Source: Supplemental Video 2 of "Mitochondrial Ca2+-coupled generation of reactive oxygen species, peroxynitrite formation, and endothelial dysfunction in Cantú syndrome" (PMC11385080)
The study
Cantú syndrome is caused by gain-of-function mutations in ATP-sensitive potassium (KATP) channels. The authors use mice to ask how KATP channel activity affects endothelial cells of small mesenteric arteries.

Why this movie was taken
It tests drug and bath-calcium effects in a third-order mesenteric artery from a Cdh5-GCaMP8 mouse without a Cantú mutation, slit open and pinned flat. The calcium sensor GCaMP8 is expressed only in endothelium and brightens when calcium rises. Left: grayscale fluorescence; right: the same field in pseudocolour (colour scale not given). Printed labels name the bath: the first frame reads 0 mM Calcium, the last 2 mM Calcium + Pin+Glib. Pin is pinacidil, a KATP opener (10 µM); Glib is glibenclamide, a KATP blocker. The times of the solution changes are not stated; follow the labels. The printed clock, apparently min:s, runs from 00:00 to 05:48 over 415 frames (about 0.84 s per frame if evenly spaced; the methods give acquisition at 2 frames/s). Scale bar 10 µm.

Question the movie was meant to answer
Does endothelial calcium signalling differ between the labelled bath conditions, and if so when and where?

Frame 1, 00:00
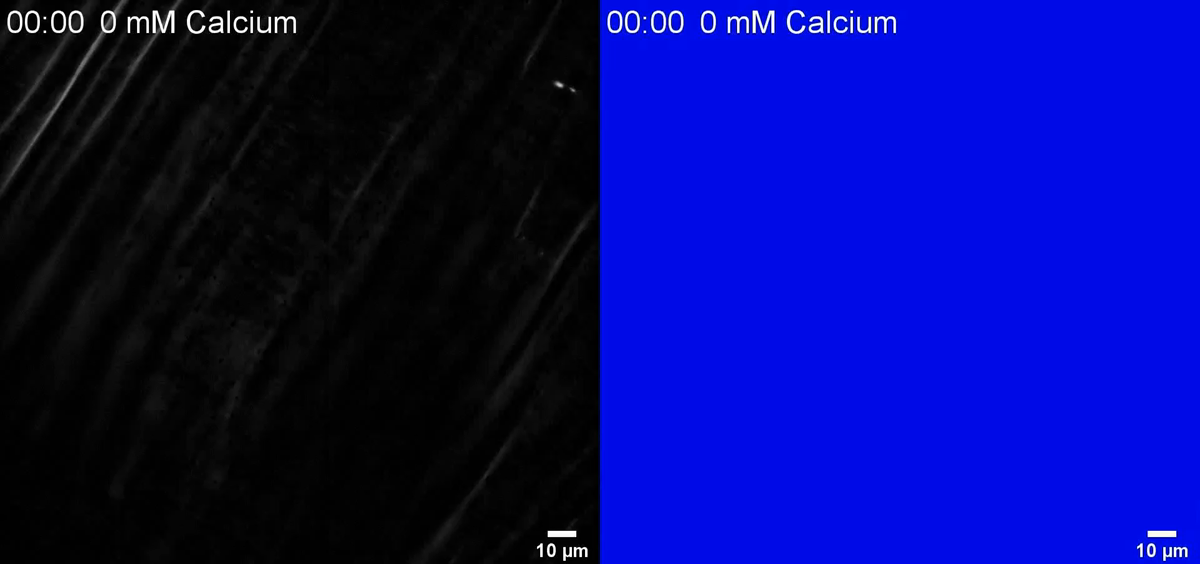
The endothelium lines a small mesenteric artery as a single sheet of thin cells, normally elongated along blood flow, over an elastic lamina and smooth muscle. In other work on such arteries, endothelial calcium rises by release from the endoplasmic reticulum through IP3 receptors and by entry through membrane channels such as TRPV4. The calcium then drives nitric oxide production and opens calcium-activated potassium channels, relaxing the muscle. Endothelial cells lack a dominant voltage-gated calcium entry route, so hyperpolarization by open KATP channels should increase the pull on calcium through any open entry channel. The drugs test that idea, and removing and restoring bath calcium tests how far signalling depends on entry. Pinacidil could also act indirectly, through muscle electrically coupled to the endothelium.

With no calcium in the bath, the endothelium appears quiet: GCaMP8 is dim across the sheet, and no cell stands out as strongly active. The faint parallel streaks probably follow the long axis of the cells or folds of the vessel wall, perhaps with elastic-lamina autofluorescence. A tiny bright pair of spots could be a local calcium event or static debris; one frame cannot tell. The uniform pseudocolour map fits low activity, but would also be flat if it plots change from this starting frame.

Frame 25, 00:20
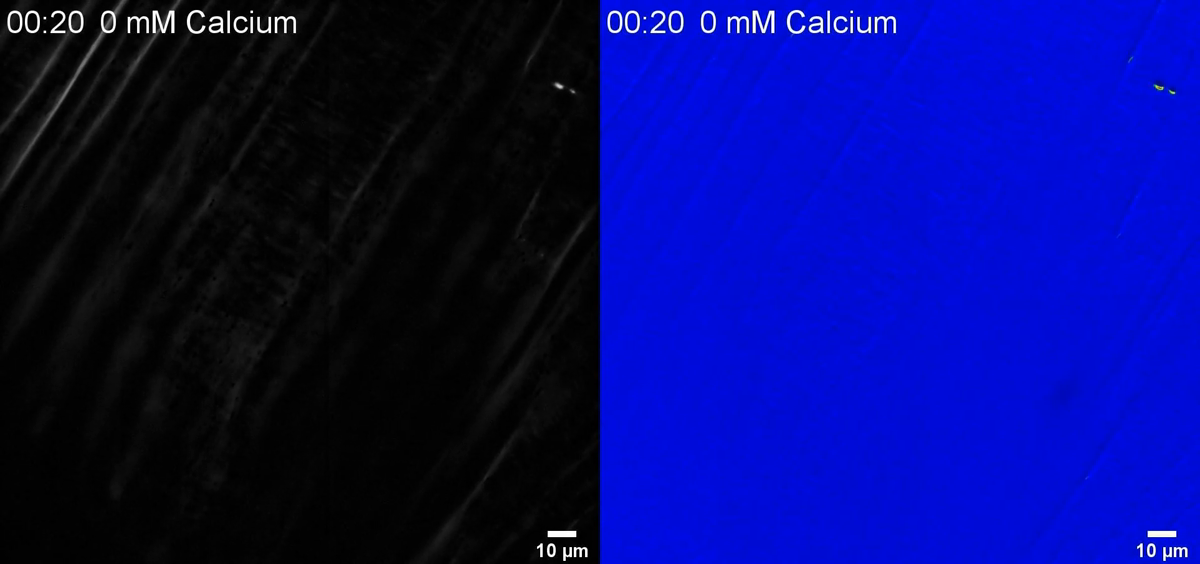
The endothelium stays quiet through these 20 seconds without bath calcium: no cell produces a flash or wave, and GCaMP8 stays dim. Any spontaneous store release here is absent or too small to see, and with entry deprived of calcium there is little to refill the stores.

The only cellular-looking change is a small local fall. A patch roughly 10 µm long, aligned with the cells, dims from about 5 s and has levelled off near the brightness of its surroundings by about 20 s. The raw GCaMP8 signal falls there too, while the dim sheet around it holds within a few per cent. A fall confined to one place is unlikely to be bleaching; pumps may be clearing leftover calcium from one cell once entry is cut off, although the change is faint and a small focus shift could mimic it.

The bright pair holds its place throughout and is probably debris; its map signal, like the faint lines along the streaks, could come from slight tissue drift. The map evidently plots change from the start, so its initial uniformity was not evidence of low activity.

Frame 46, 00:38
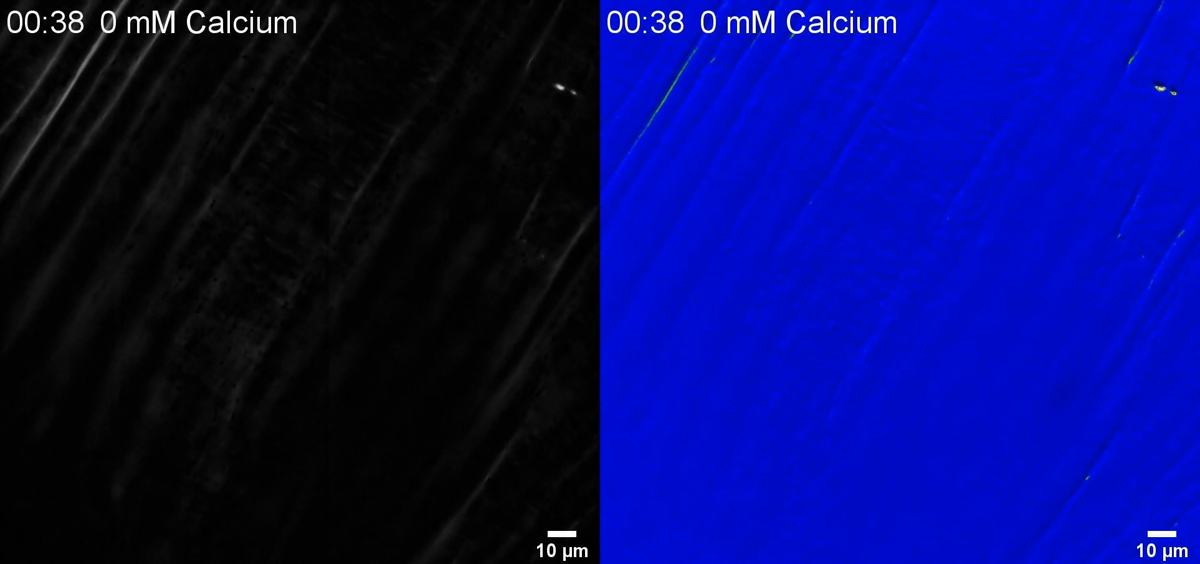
The endothelium is still silent without bath calcium: over these 18 seconds no cell flashes and no wave crosses the sheet. That extends the quiet to nearly 40 seconds, so any store release is either rare or too weak for GCaMP8 to show here.

What grows is a set of hair-thin lines in the map, along the existing wall streaks. They strengthen gradually and together at widely separated places, stay put, and several have a dark line beside the bright one. A calcium rise would be expected to fill part of a cell body, so these lines more likely mark a slight sideways creep of the pinned wall, perhaps as its muscle or elastic tissue relaxes; the sheet has moved by well under a micrometre.

The earlier dark patch keeps its lowered level and falls no further, as expected if a small leftover calcium signal in one cell has already been cleared. The map also darkens everywhere, but raw GCaMP8 in the dim parts of the sheet stays within a few per cent of its start, so this broad darkening gives no good evidence of a sheet-wide calcium fall.

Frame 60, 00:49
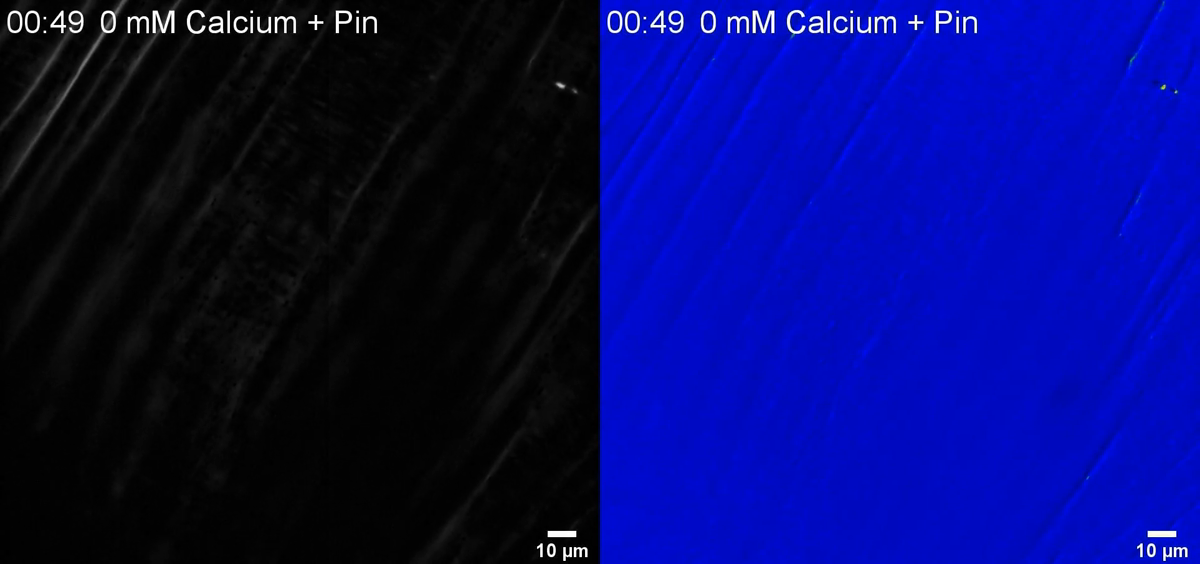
The endothelium is still silent as the label changes to 0 mM calcium plus pinacidil at 00:49: no cell body brightens and no wave starts. With less than a second under the new label, this is not yet a test of the drug; pinacidil must reach the wall and open KATP channels. Even if hyperpolarization follows, it has almost no outside calcium to draw in, so little entry would be expected.

The strongest thin line in the map holds until about 00:44, then fades and is gone by 00:48, while the debris-like pair's map signal shrinks. Both changes begin before the label switches, so they cannot be credited to pinacidil unless the label lags the solution. They fit the wall shifting partly back toward its starting position, perhaps nudged by bath flow. This reversal weakens my earlier suggestion of a steady creep from tissue relaxation, but supports movement over calcium as the source of the lines.

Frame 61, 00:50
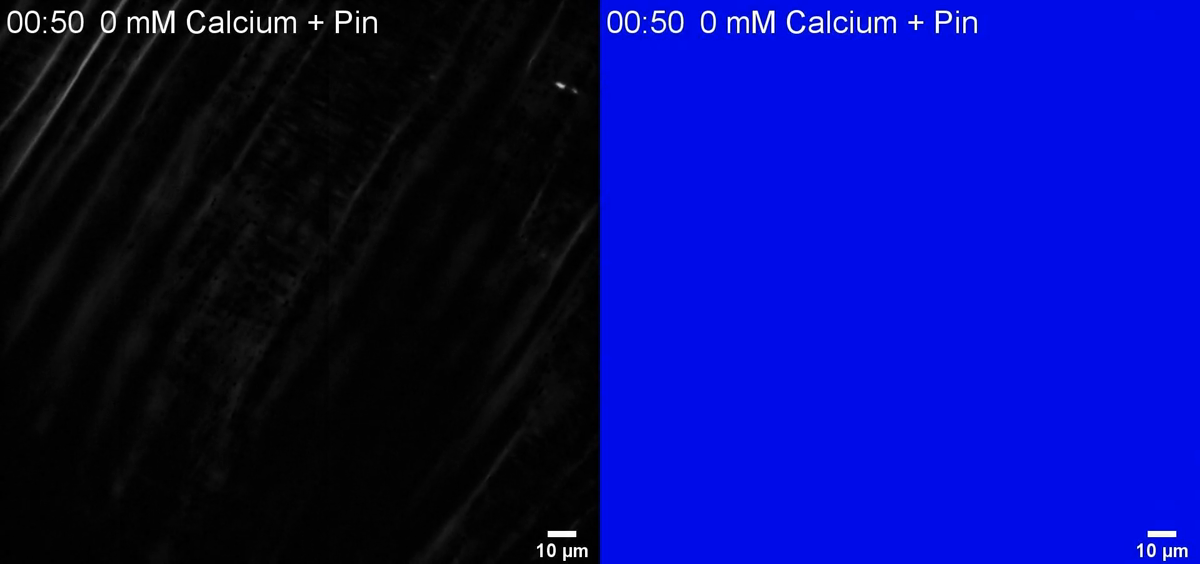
The endothelium remains quiet at the start of the pinacidil period: in the raw GCaMP8 image no cell body brightens or dims clearly and the wall streaks keep their pattern. Any KATP-driven hyperpolarization has not raised calcium visibly, as expected if there is almost none outside to enter.

The map's abrupt return to complete uniformity is not a cellular event. A whole sheet could not recover its slow decline and lose every wall line in about a second while its raw fluorescence stays nearly the same. The map has most likely been given a new reference frame for this condition, so it will now show changes within pinacidil but hide a steady calcium difference from the drug-free period.

The raw image passes through the reset without any extra jump in brightness or position, so the artery gives no sign of a break in the recording here. The label is therefore a fair guide to time in the drug, although pinacidil may reach the cells somewhat later.

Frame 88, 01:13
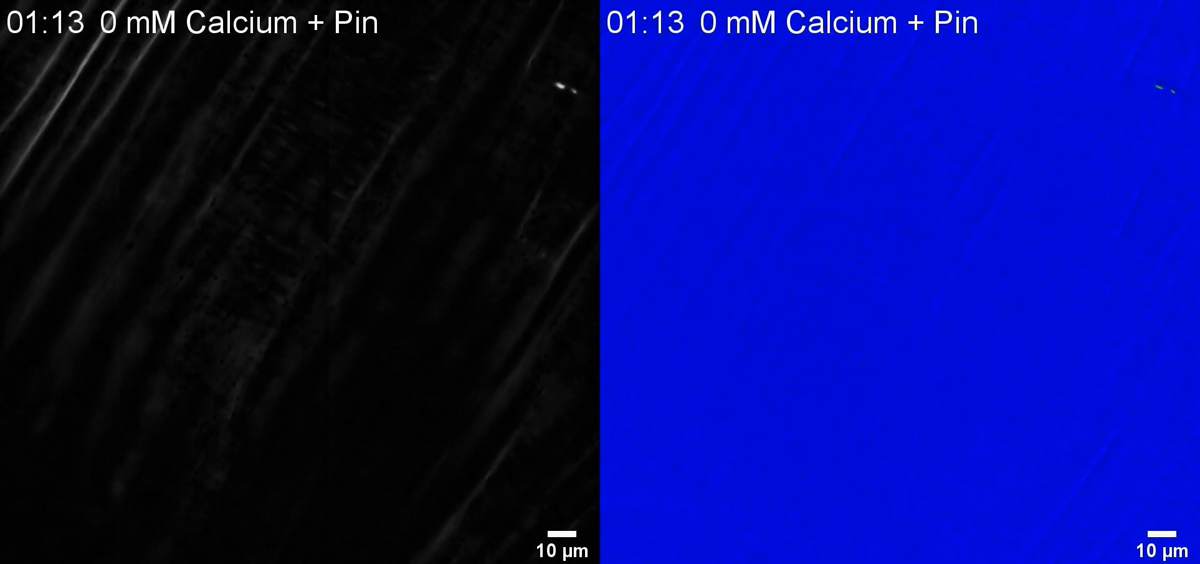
The endothelium stays silent through about 23 seconds of labelled pinacidil exposure without bath calcium: no cell body lights up, and no wave passes between neighbours. Opening KATP channels therefore produces no visible store release here. Hyperpolarization strengthens the pull on calcium but cannot supply it, so silence is expected with almost none outside. The movie does not show membrane voltage, however, so the silence cannot tell us whether the channels have opened.

The wall streaks again produce thin lines in the map, strongest around 00:54 to 00:58 and nearly gone by 01:13. This return toward the reference supports small back-and-forth movement of the pinned wall, and it gives no sign of the lasting shift that drug-induced muscle relaxation might cause. The map again darkens very slightly across the sheet, as it did before the drug, but raw GCaMP8 in the dim sheet stays level. The darkening is therefore not good evidence of a calcium fall, with or without pinacidil.

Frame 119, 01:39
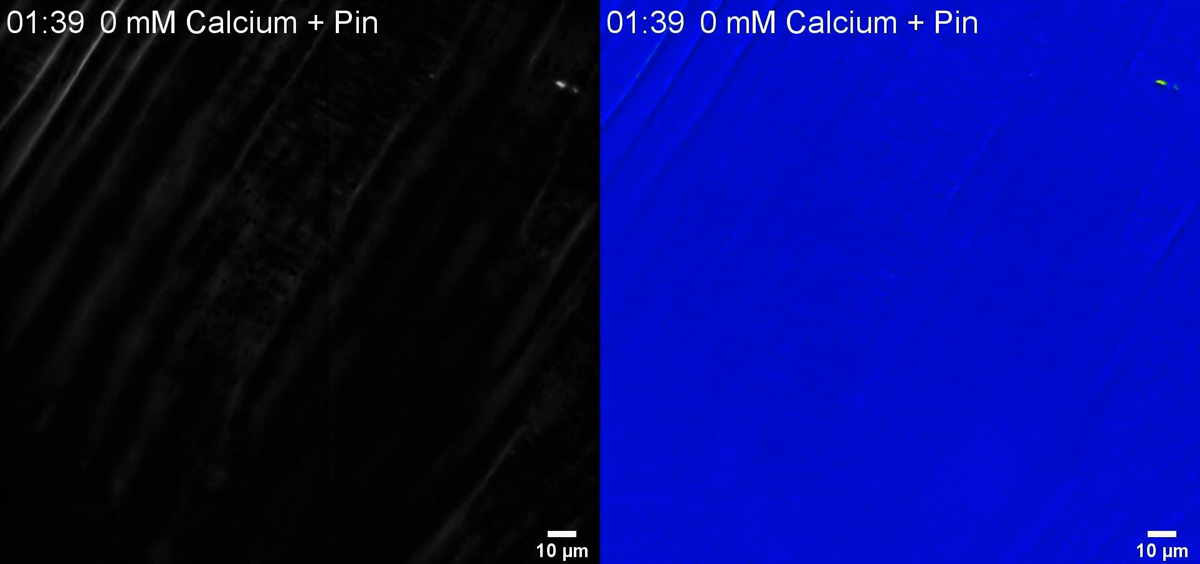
The endothelium remains silent in pinacidil without bath calcium: no cell body flashes and no wave spreads through the sheet. About 50 labelled seconds in the drug have now passed without a visible calcium rise, still as expected when hyperpolarization has almost no outside calcium to pull in.

What changes is the wall. Its lines in the map vanish by about 01:21, return near 01:26, and are strongest around 01:31 to 01:35 before easing. The raw streaks dim by several per cent and the debris-like pair shifts slightly, which fits sideways movement with some loss of focus. The map also darkens over the whole sheet, yet raw GCaMP8 between the streaks stays level, so no general calcium fall is indicated. A faint speck on one streak from 01:31 stays put and fades without spreading, so it is probably also movement.

Pinacidil relaxing the muscle could contribute to this shift, but similar movement occurred before the drug.

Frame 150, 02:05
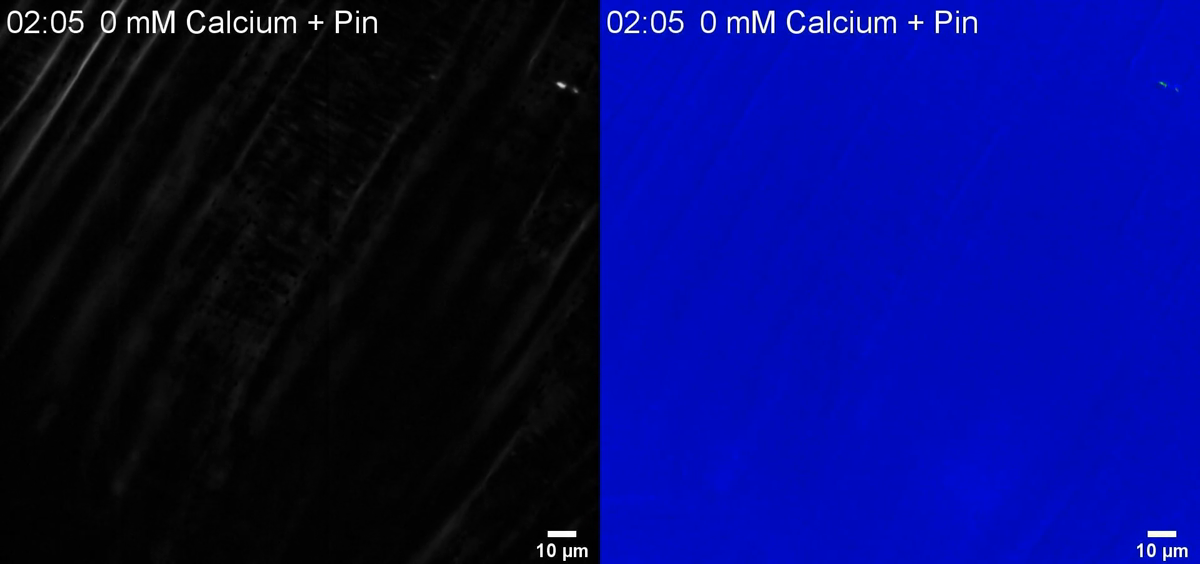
The endothelium as a whole stays silent through about 75 labelled seconds of pinacidil without bath calcium: no cell flashes, and no wave crosses the sheet. This longer silence still fits a lack of calcium to enter, but it cannot show whether KATP channels have hyperpolarized the cells.

One place may be the exception. From about 01:43 a diffuse patch, roughly a cell's width across, begins to brighten very slowly. Raw GCaMP8 there creeps up while the dim sheet around it stays level, so the patch is not just left behind by darker surroundings. It neither flashes nor spreads. One cell may be raising its calcium gradually from stores or from traces of calcium left in the bath, but the signal is still very weak and a slow focus change could do the same.

The wall lines are clear in the map until about 01:47, then fade and are almost gone by 02:00, so the wall has probably moved back toward its reference position. The patch brightens as they fade, which argues against sideways movement as its cause.

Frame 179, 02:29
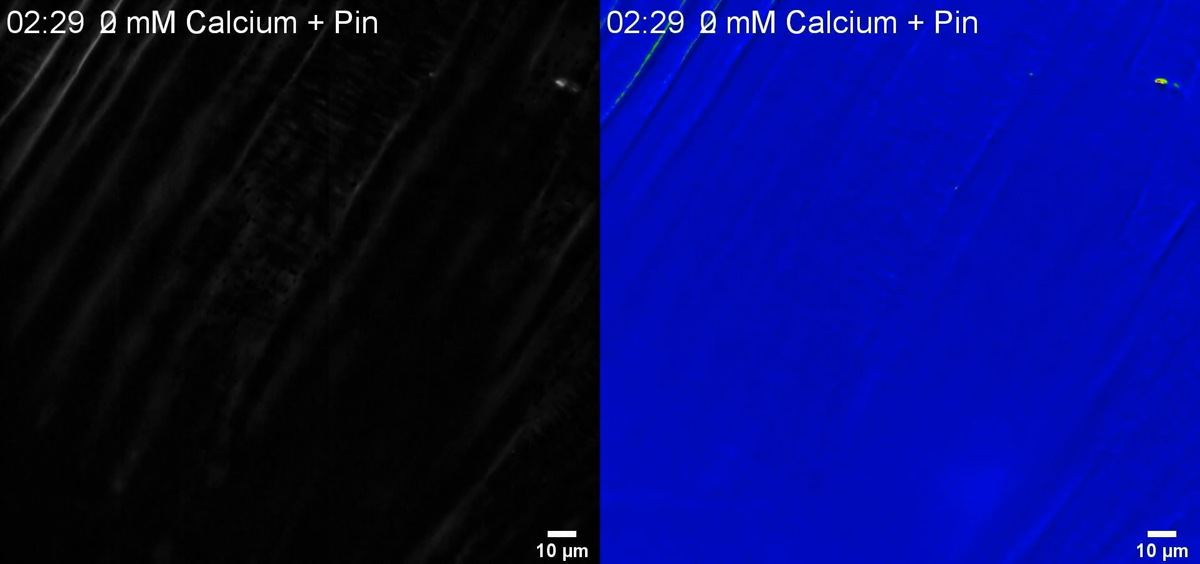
The endothelium completes about 100 labelled seconds of pinacidil without bath calcium with no flash in any cell body and no wave across the sheet. The label now overprints 0 with 2, so calcium is being restored in pinacidil at about this moment. No new response is visible in this frame, and the map keeps its pinacidil-period pattern with no reset, so it still reflects the calcium-free period.

One site does keep changing. The diffuse patch strengthens steadily before the label changes, its raw GCaMP8 now roughly 1.5 times its level at 01:30, while the sheet around it stays level. One cell is therefore probably raising its calcium slowly, drawing on stores or residual bath calcium, or else calcium returned to the bath earlier than the label says. A cell coming gradually into focus remains possible because the signal is so weak.

The wall also moves again: its lines are nearly absent until about 02:13, return by about 02:20 and strengthen through 02:28, while the streaks blur. If KATP channels have hyperpolarized these cells, restored calcium should now be drawn in through any open entry channels.

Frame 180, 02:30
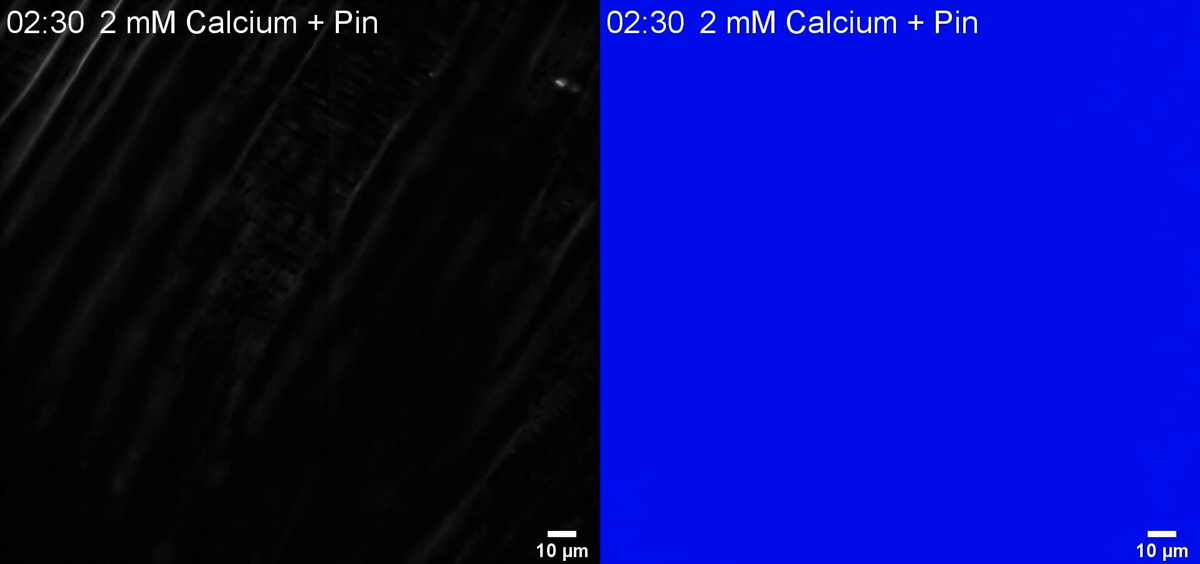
The endothelium has not visibly responded as the label settles on 2 mM calcium with pinacidil. In the raw GCaMP8 image no cell body brightens, and the wall streaks and debris-like pair look almost the same as a second earlier. Restored calcium has therefore not produced a large rise across the sheet by this frame. Either it has only just reached the cells, or few entry channels are open and pumps hold resting calcium low; hyperpolarization increases the pull on calcium but does not itself open channels such as TRPV4.

The map's return to uniformity repeats the reset at the first label change, so it is a new reference and not a cellular recovery. It hides the faint patch that had been strengthening without bath calcium, although raw GCaMP8 there is unchanged across the reset. The raw image shows no jump in brightness or position, so there is no sign of a break in the recording. One frame cannot settle whether entry has begun.

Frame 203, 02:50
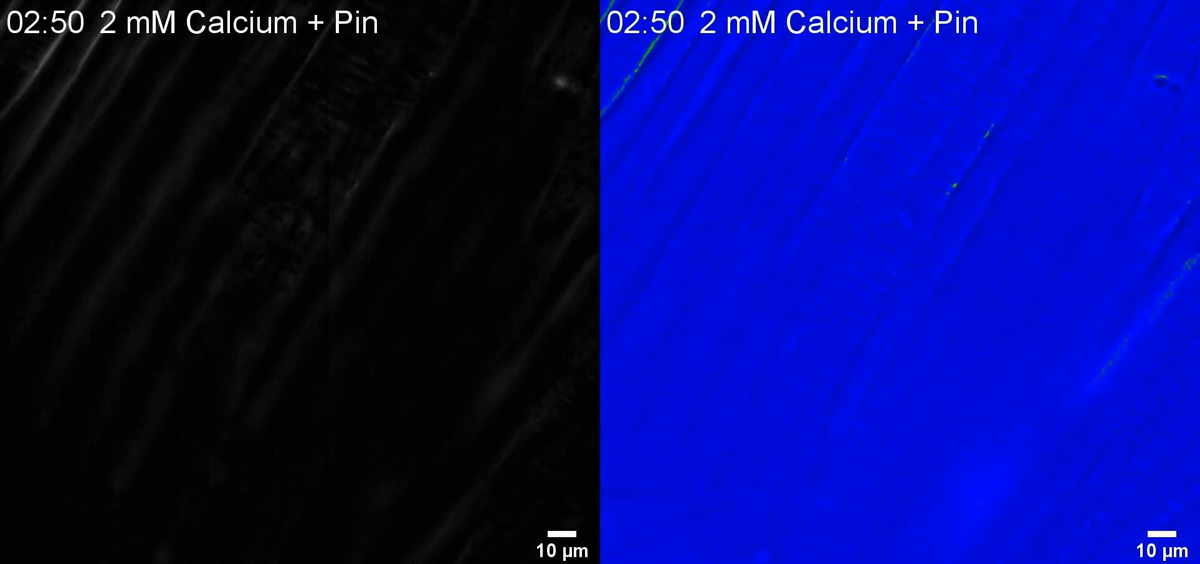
The endothelium gives its first clear calcium rise about 20 labelled seconds into restored calcium with pinacidil, and it is slow and local. The diffuse patch about 20 µm across, already faintly brightening before calcium returned, now speeds up: its raw GCaMP8 climbs from about 1.5 times to nearly three times its surroundings between 02:31 and 02:51. The acceleration after restoration fits entry through a few open channels, strengthened by any KATP hyperpolarization, in a cell whose calcium was already drifting up.

From about 02:39 a band several µm wide and some 50 µm long, aligned with the cells, also brightens. It is broader than the hair-thin wall lines that appear around 02:43, about the size of an elongated endothelial cell, and it nearly doubles while the bright streaks elsewhere dim. That favours a calcium rise, but the band follows a raw streak, has a dark line beside it, and grows while the debris-like pair blurs, so a fold shifting into focus could contribute.

No flash or wave occurs, and most of the sheet stays quiet, so restored calcium has not triggered widespread signalling.

